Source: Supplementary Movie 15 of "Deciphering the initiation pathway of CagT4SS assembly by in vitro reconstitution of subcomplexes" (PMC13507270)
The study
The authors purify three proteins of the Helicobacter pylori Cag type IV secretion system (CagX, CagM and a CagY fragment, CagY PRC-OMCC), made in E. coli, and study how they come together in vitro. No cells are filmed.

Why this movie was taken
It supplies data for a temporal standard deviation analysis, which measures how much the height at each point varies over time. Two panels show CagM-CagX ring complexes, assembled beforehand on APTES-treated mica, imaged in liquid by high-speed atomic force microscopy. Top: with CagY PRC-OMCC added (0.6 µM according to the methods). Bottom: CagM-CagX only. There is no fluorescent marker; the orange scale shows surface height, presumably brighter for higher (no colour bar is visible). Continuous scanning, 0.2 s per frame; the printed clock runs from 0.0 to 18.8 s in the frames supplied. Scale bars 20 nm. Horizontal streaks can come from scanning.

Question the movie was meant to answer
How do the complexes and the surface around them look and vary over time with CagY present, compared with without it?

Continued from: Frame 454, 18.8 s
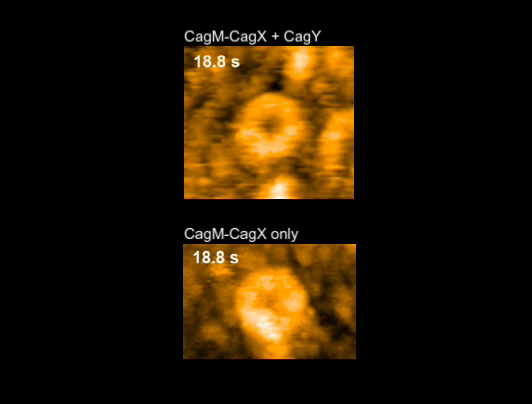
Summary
In *H. pylori*, CagX, CagM and CagY belong to the core complex of the machine that delivers CagA into gastric cells. Here, preassembled CagM-CagX rings lie on mica, so the movie shows how finished scaffolds behave, not how they form. Both rings stay closed from 0.0 to 18.8 s.

In the CagY-exposed ring, height moves between rim sites within one or a few scans. A near-rim sector is favoured (3.0 s), a pore-edge site stands very tall from 5.8 to 6.4 s, and a flank site stays down from 5.2 to 5.8 s while the pore is wide. The rim is nearly even at 13.6 s, then regains its raised sites at 13.8 s. Flexible domains, or CagY visiting preferred sites, could cause this. Much of the whole-rim brightening and fading (9.2, 12.0, 14.0 s) is shared by neighbouring particles and is probably a display-scale or tip effect.

The CagM-CagX ring also fluctuates, but its height keeps returning to one sector, beside an attached band. Its centre stays mostly shallow. Most nearby particles persist, whereas low material around the CagY-exposed ring rearranges repeatedly.

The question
The movie answers partly. The surroundings vary more with CagY: the surface pattern correlates about 0.66 from scan to scan, against 0.93 without it. A before-and-after control agrees: in Supplementary Movie 14, where CagY is added to one field of CagM-CagX complexes, the scan-to-scan correlation of the low surface falls from 0.96 to 0.81-0.91. Supplementary Movie 2 shows what moving CagY looks like alone: one molecule stays parked while another appears as short streaks in changing places. Loosely held CagY is therefore the probable cause, although tip changes after the addition are not excluded. The authors report the same direction, a median temporal SD of 0.81 nm with CagY and 0.51 nm without.

Stable CagY binding to the ring is not shown. Once each scan's average pattern is removed, rim changes carry over from one scan to the next equally weakly in both rings (correlation about 0.27) and are gone by about 2 s. Height cannot identify CagY, rim movement occurs without it, and there is one ring per condition. Each scan seems to be displayed on its own height scale, so absolute heights cannot be compared here.

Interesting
1. Both rings favour one tall sector, on roughly the same side of the image. Subunits may be unevenly occupied or flexible, and the attached band may lift the CagM-CagX sector, but tip shape or scan direction could impose it. The ring in Supplementary Movie 14 is highest on a different, adjoining flank, which argues only weakly against a fixed tip effect. Confidence in a molecular cause is low. Rotating the scan and imaging many rings would test whether the sector follows the ring.

2. The pore looks deeper with CagY, but CagY is probably not the reason. In Supplementary Movie 14 one ring already has a clear pore before CagY, and its depth relative to the rim is unchanged afterwards (0.62 and 0.61). The two rings here more likely differ in orientation, completeness or tip sharpness. Confidence is moderate, since only one ring was followed through the addition. Repeating this on many rings with calibrated profiles would settle it.

3. The surface beside the CagY-exposed ring's far rim is lower than its surroundings in nearly every scan and deepens from 16.6 to 18.8 s. Local mica chemistry or the ring's edge may exclude loose protein, or the tip may under-read a spot between two tall objects. I am fairly sure of the gap, not its cause. Varying CagY concentration and APTES coating, with a CagY-only control and the scan direction reversed, would help.

